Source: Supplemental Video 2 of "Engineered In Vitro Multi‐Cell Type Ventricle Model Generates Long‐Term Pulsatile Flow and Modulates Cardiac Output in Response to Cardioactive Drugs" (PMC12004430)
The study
The authors seed cardiomyocytes made from human induced pluripotent stem cells (line NP0040-8) onto a thin hemispherical silicone (PDMS) membrane coated with polydopamine and laminin 511 E8 fragments. They keep it in a bioreactor as a model of the left ventricle, and study the beating of the cells and any flow it produces.

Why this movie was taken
The paper cites its supplementary videos, brightfield and calcium fluorescence, together in the section on ventricles seeded with cardiomyocytes only. The caption gives only the video number; from the green fluorescence this is taken to be calcium imaging (green, expected to be brighter when calcium rises). The calcium indicator, culture day and frame interval are not stated. No drug treatment is mentioned for it. Single panel; the first and last frames appear to show different fields, so the file may contain more than one. Scale bar 200 µm; no clock.

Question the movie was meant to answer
Does the calcium signal in the cells change over time, and how does its timing compare between cells across the field?

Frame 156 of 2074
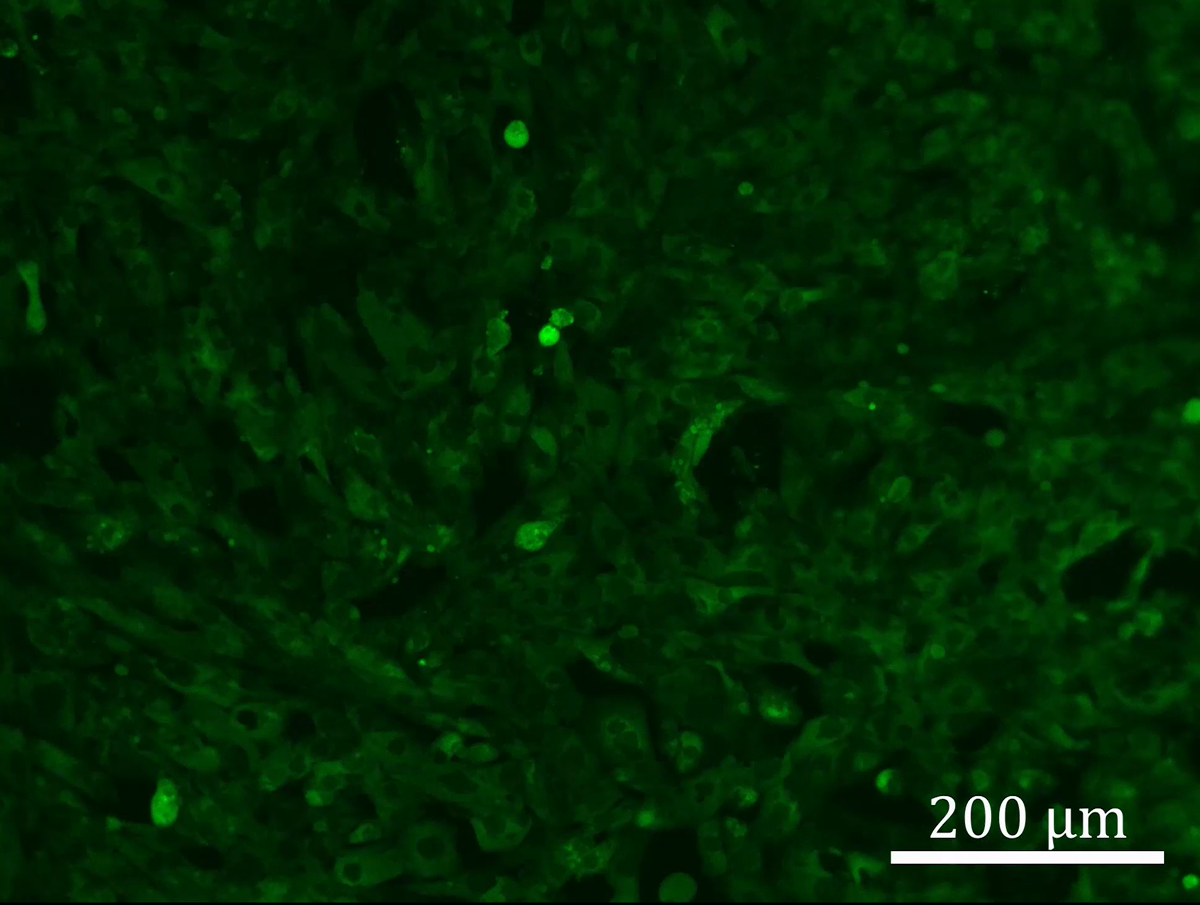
These human iPSC-derived cardiomyocytes form a nearly confluent sheet, gripping the laminin-coated membrane, probably through integrins. The opening title says they carry the calcium indicator Fluo-8, that the membrane lies stuck on a glass coverslip, and that playback is in real time. In cardiomyocytes generally, an action potential opens L-type calcium channels, and the entering calcium triggers further release from the sarcoplasmic reticulum through ryanodine receptors. Calcium binds troponin C and the cell contracts, then SERCA and the sodium-calcium exchanger clear it and the cell relaxes. Immature iPSC-derived cells often pace themselves, and gap junctions can pass excitation between neighbours. The movie tests whether calcium rises and falls here, and whether cells do so together, as a pumping ventricle would require.

The first few frames show a slight field-wide dimming, so the sheet is probably already clearing calcium from a beat that began before the recording. Many cells are spread or spindle-shaped, and one group runs roughly parallel, a local alignment without one direction across the whole sheet. Several show dark, nucleus-sized centres, so their signal is mainly cytoplasmic. Dark gaps interrupt the sheet and could force excitation to detour. The few intensely bright, rounded cells are probably poorly attached or dying, with calcium overload or concentrated dye, so their brightness is not evidence of a beat.

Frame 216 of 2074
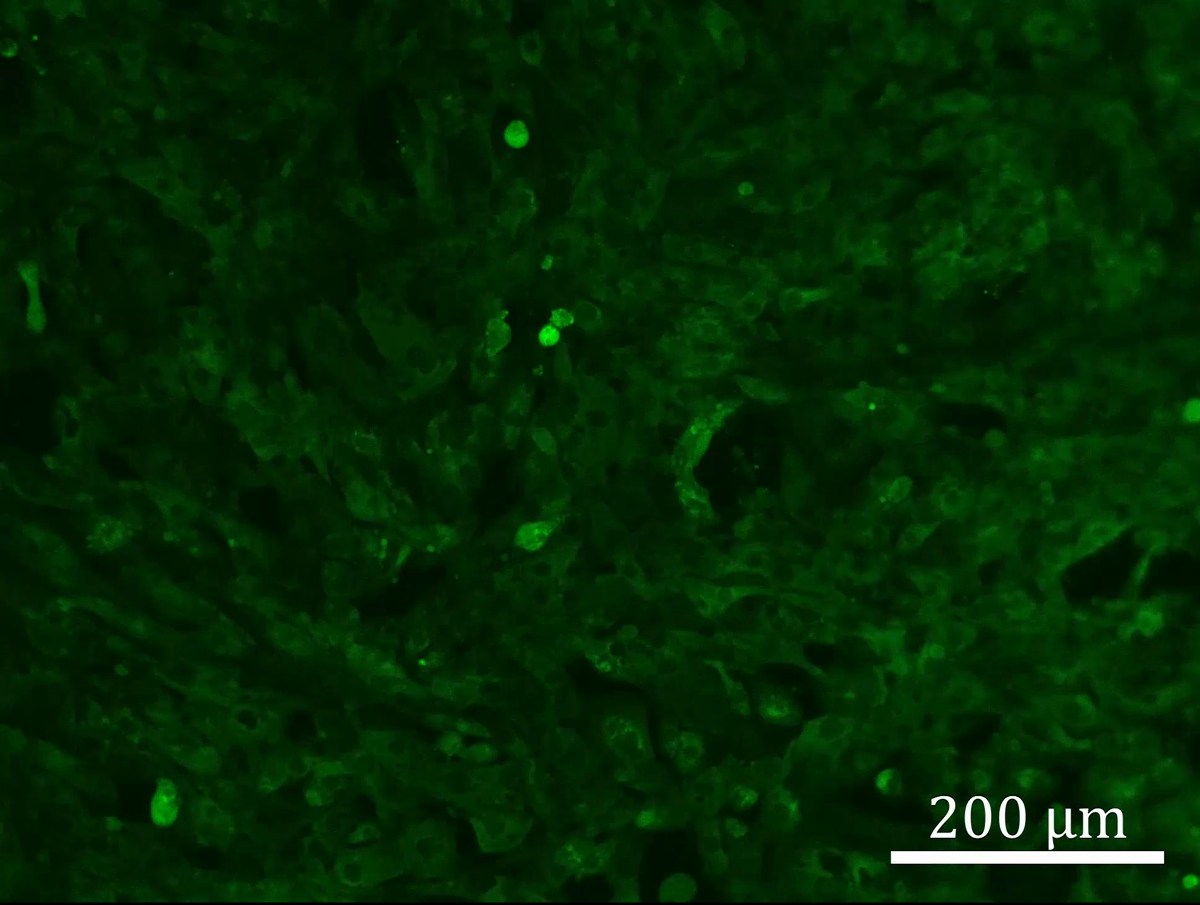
The sheet completes the fall of one calcium transient and starts another. Cytoplasmic signal drops progressively across most cells to a low at frame 209, close to the resting level, then turns up field-wide by 213 and is still climbing at 216.

The fall lasts more than 50 frames, while about seven frames of rise recover everything lost since the recording began. That asymmetry fits a fast release through L-type and ryanodine channels followed by slower removal, probably by SERCA and sodium-calcium exchange. Recovery argues against bleaching. The bright rounded cells hold nearly steady, which argues against a lamp change and suggests they do not take part in the beat.

Cells on both sides of the gaps brighten within the same four frames, so they are probably electrically coupled, presumably by gap junctions, with excitation passing around the gaps. A fast wave could look simultaneous at this spacing, so its origin and direction stay unresolved.

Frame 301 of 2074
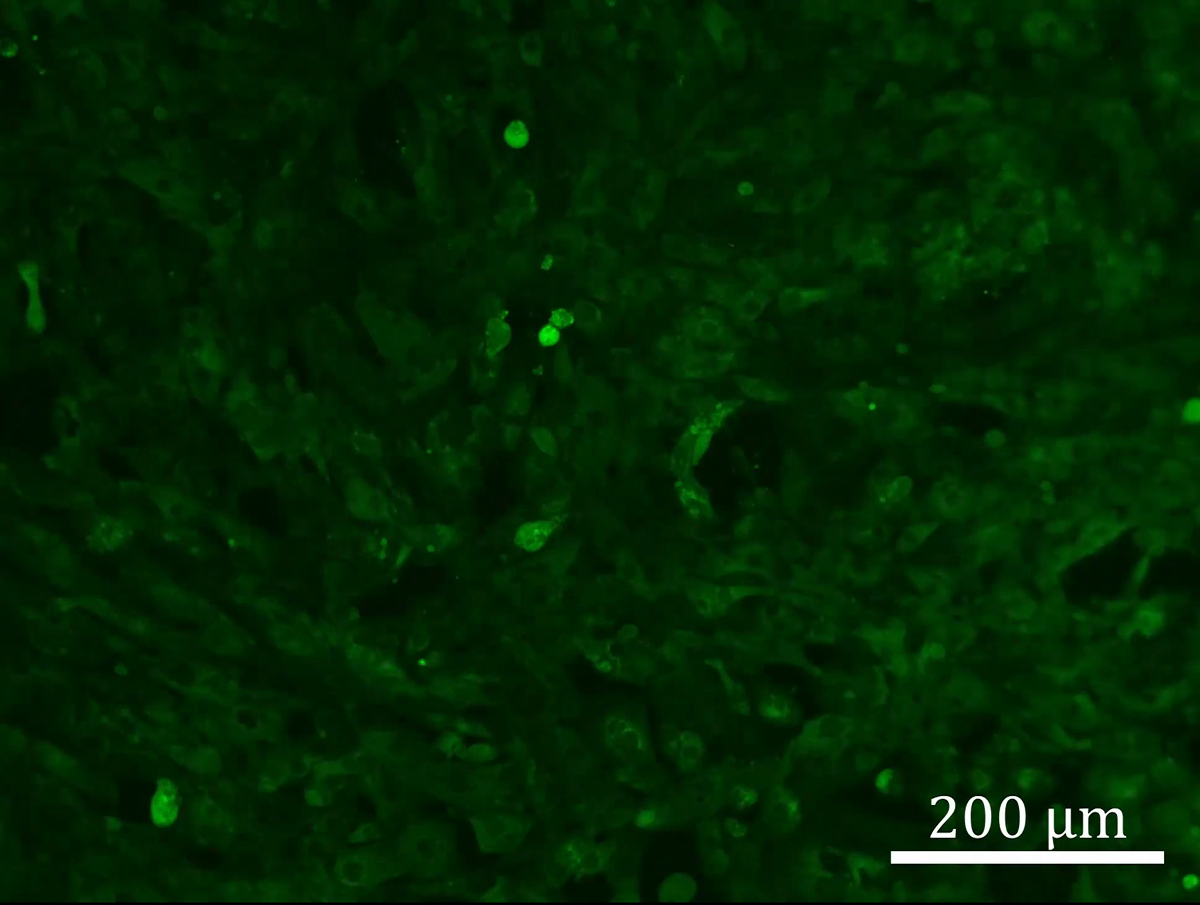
The sheet completes one full calcium cycle and begins another, so this is a repeating beat. Cytoplasmic calcium is still climbing at frame 216, peaks near 226, falls to a low at 293 and is rising again by 297. The rise takes about 16 frames, with almost half of it in the first four, and the decline about 65 frames. Release is therefore several times faster than clearance.

Successive upstrokes begin about 84 frames apart. With no drug or pacing mentioned, spontaneous pacemaking is likely, perhaps through HCN current and calcium cycling in these immature cells, although external pacing is not excluded. The decline probably reflects SERCA and sodium-calcium exchange restoring low calcium for the next release.

Cells throughout the field rise and fall in the same phase, including around the gaps, which strengthens the case for electrical coupling. The bright rounded cells again stay nearly constant. Both sides of the field have reached the same fraction of the rise by 297, so no conduction delay shows in this beat.

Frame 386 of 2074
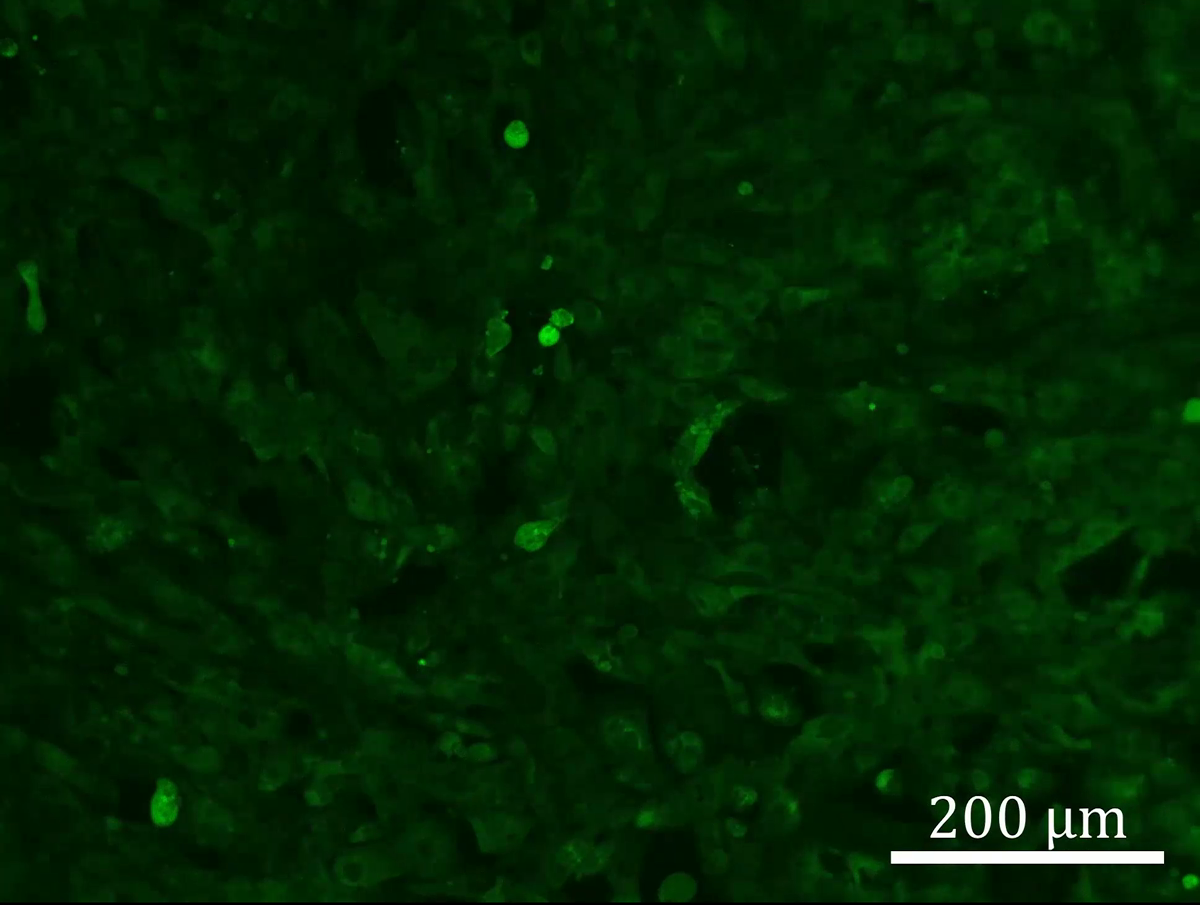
The sheet fires another complete calcium transient and starts the next. Cytoplasmic calcium peaks near frame 312, falls to a low at 377 and has recovered almost halfway by 386. The upstroke again follows the last by about 84 frames, so the beat is close to regular, as expected if a stable pacemaker, or pacing, drives it.

The signal drops to half its height about 20 frames after the peak and then sinks more slowly to the low. This fits SERCA and sodium-calcium exchange removing calcium, with indicator unbinding possibly prolonging the fall.

The new upstroke gives a first hint of conduction: at 381 cells over roughly two thirds of the field have begun to brighten while those toward the opposite side have not. Excitation may therefore cross from one side to the other, with a lag of about a frame, though this is one beat.

Gap edges and cell outlines stay in place through the beat and become easier to see mainly because the bordering cells brighten. Any shortening is too small to measure here, as a membrane stuck to glass would favour.

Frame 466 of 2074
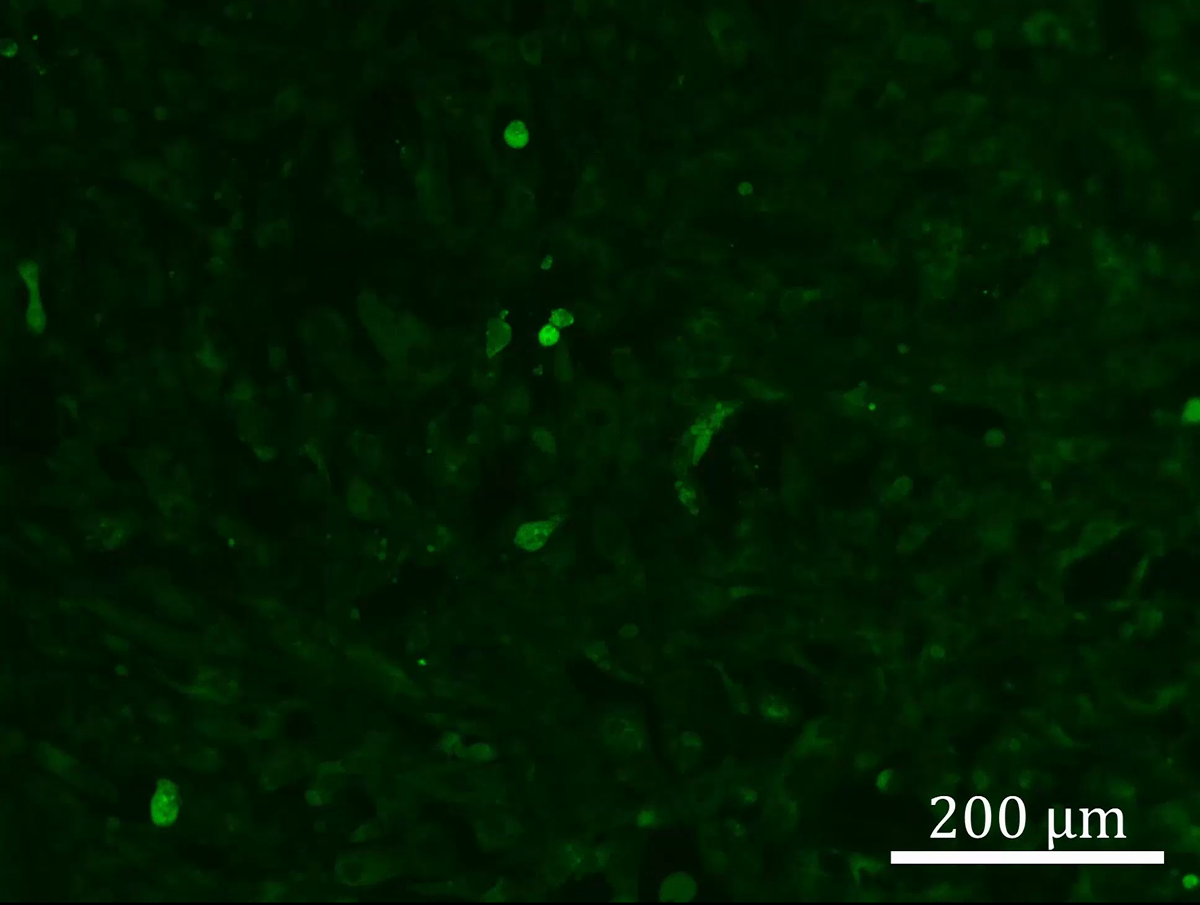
The sheet fires another calcium transient and returns to diastole. Cytoplasmic calcium is highest near frame 397, about 84 frames after the last peak, so the beat stays close to regular. It is lowest at the end, near 465, just before the next upstroke would be due.

Calcium falls most between 399 and 439, then flattens. Pumping by SERCA and sodium-calcium exchange would slow this way as cytoplasmic calcium runs down.

At the low, the cells lining the large central gap lose much of their diffuse signal but keep bright granules, probably dye trapped in organelles or autofluorescent material rather than cycling calcium.

The gaps stand out more near the peak because their margins brighten, while the margins themselves keep their positions, so contraction is not resolved. The rise and fall remain field-wide: once the upstroke is under way no clear lag between the two sides persists.

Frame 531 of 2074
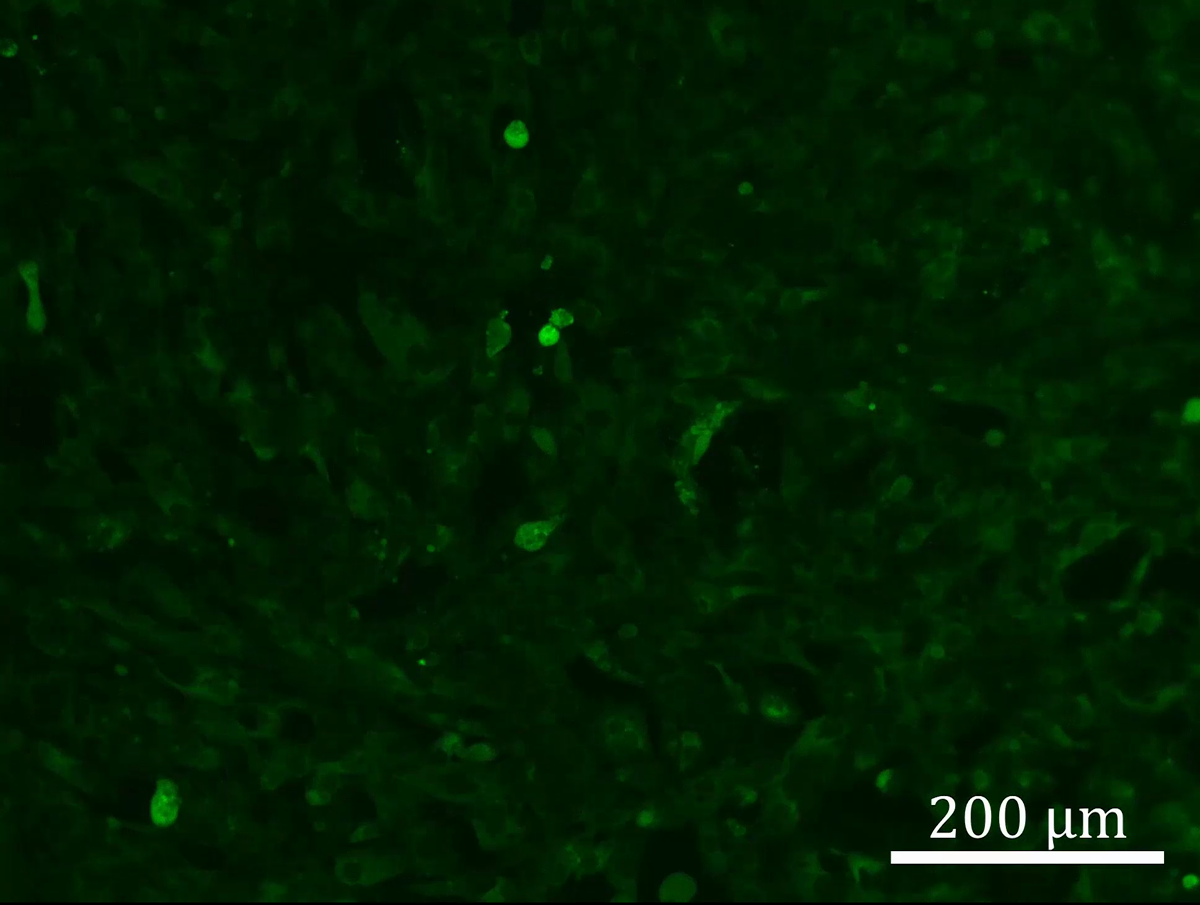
The sheet fires its next beat, and this one shows how abrupt calcium release is. Cytoplasmic calcium leaves its low at 465 to 469, covers half the rise by 469, is near-maximal by 477 and peaks about 481. Near-synchronous opening of ryanodine receptors, triggered by calcium entry, would explain the steep start, with continuing release or indicator lag rounding the top.

The signal stays high through 488, then declines to 531 without quite reaching the level at 466, so clearance is still under way. The peak lies about 84 frames after 397, so four successive upstrokes have kept nearly the same interval.

The sheet barely moves as calcium rises: most features shift by under half a micrometre and gap edges stay put, although their outlines sharpen just after the peak. Shortening normally follows calcium because troponin activation and cross-bridge cycling take time, but glass-stuck cells probably contract nearly isometrically, so no such lag can be read here.

Cells across the field, including around the gaps, have all climbed a large part of the way by 469; the bright rounded cells barely change. Any conduction delay fits within about four frames.

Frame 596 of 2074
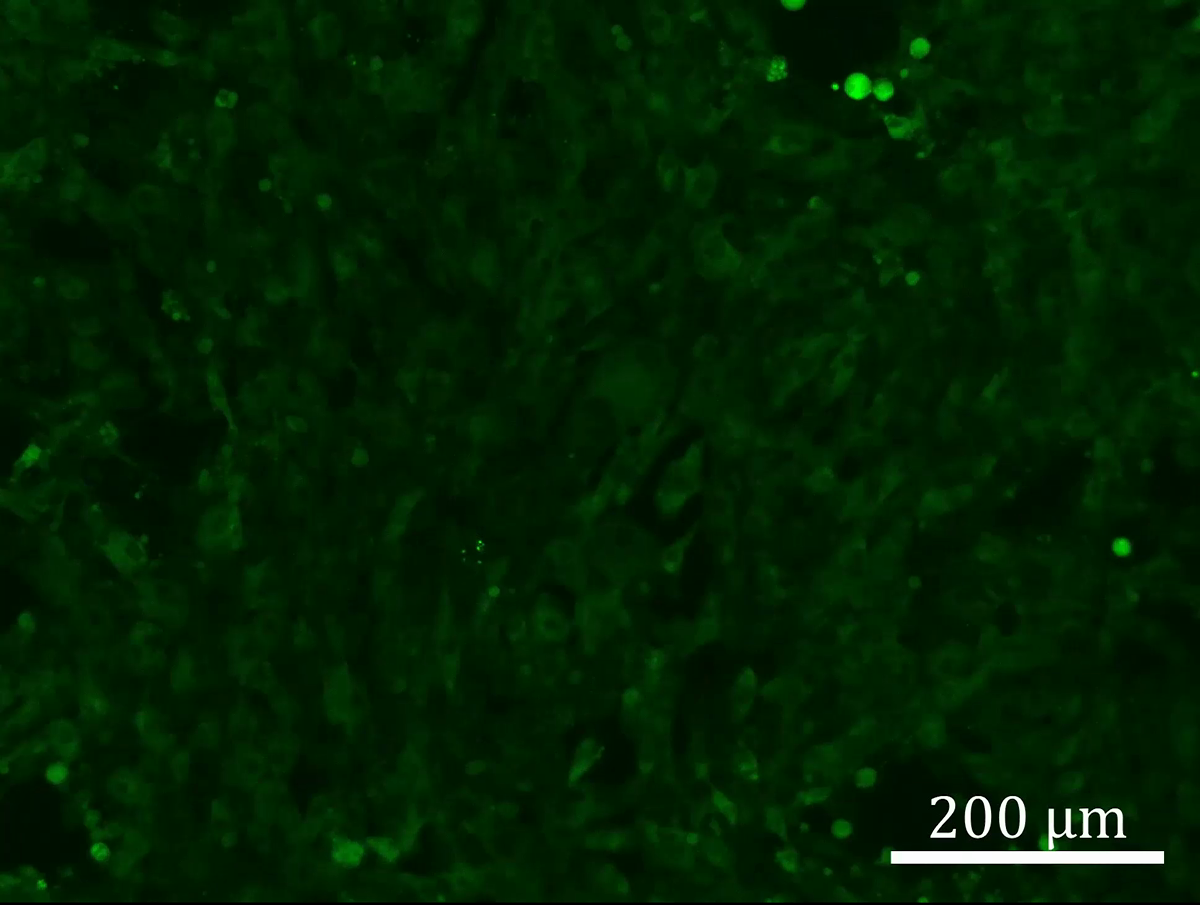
The movie leaves the first preparation before its calcium finishes falling and opens on a second one, introduced as Sample 2, so the differences between these frames are not a response by the same cells. The rhythm, rise time and coupling evidence from five transients apply to the first sample only; this one must show its own.

These cardiomyocytes also form a nearly confluent sheet with scattered gaps. Many are spindle-shaped, and neighbours near the centre lie roughly parallel, probably guided by contact with each other and tension in the sheet. Moderate, diffuse cytoplasmic signal fills most of them, but a single frame cannot say whether calcium is rising, falling or at rest, and brightness cannot be compared between samples because indicator loading may differ.

Intensely bright, rounded cells cluster beside one gap, and some cells look granular. As before, these are probably detaching or dying, which could also help create the gaps. Whether the sheet beats together remains to be seen.

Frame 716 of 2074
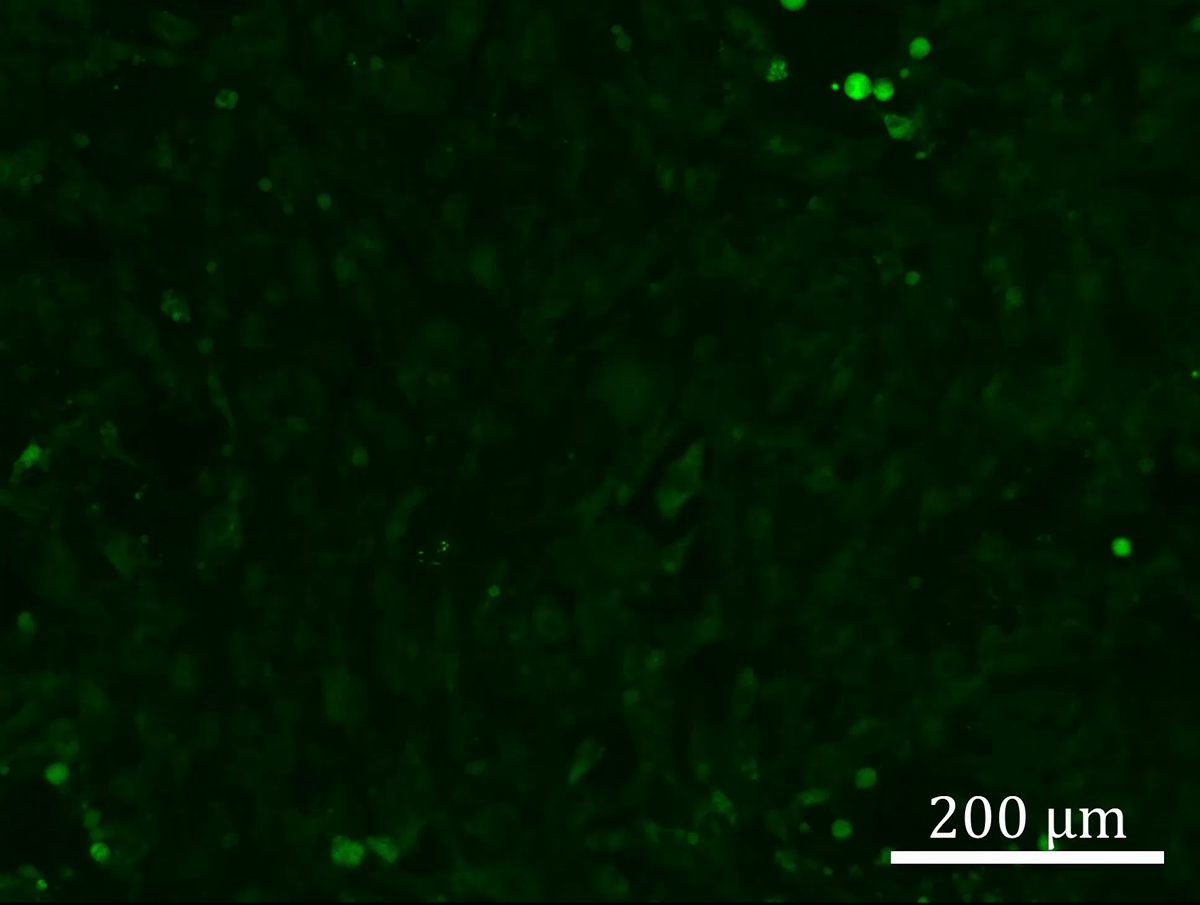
This second sheet beats too: its cells run one large calcium transient between frames 596 and 716. Cytoplasmic signal is already part-way up at 596, peaks field-wide near 615, then falls through every later sample, with no new upstroke by 716. Frame 596 therefore caught an upstroke, not rest.

The fall takes about 29 frames to reach half height and continues for roughly 100, against about 20 and 65 in the first sample. Playback is labelled real-time, so the two share a time scale: SERCA and sodium-calcium exchange probably clear calcium more slowly here, though heavier indicator buffering could also prolong the decay.

Cells on both sides of the gaps share the phase, consistent with electrical coupling. The gap edges keep their positions as calcium rises and falls, so contraction is not resolved. The spindle cell isolated in the central gap changes much less than its neighbours, perhaps because it is poorly coupled or not a cardiomyocyte. The bright rounded cells stay steady.

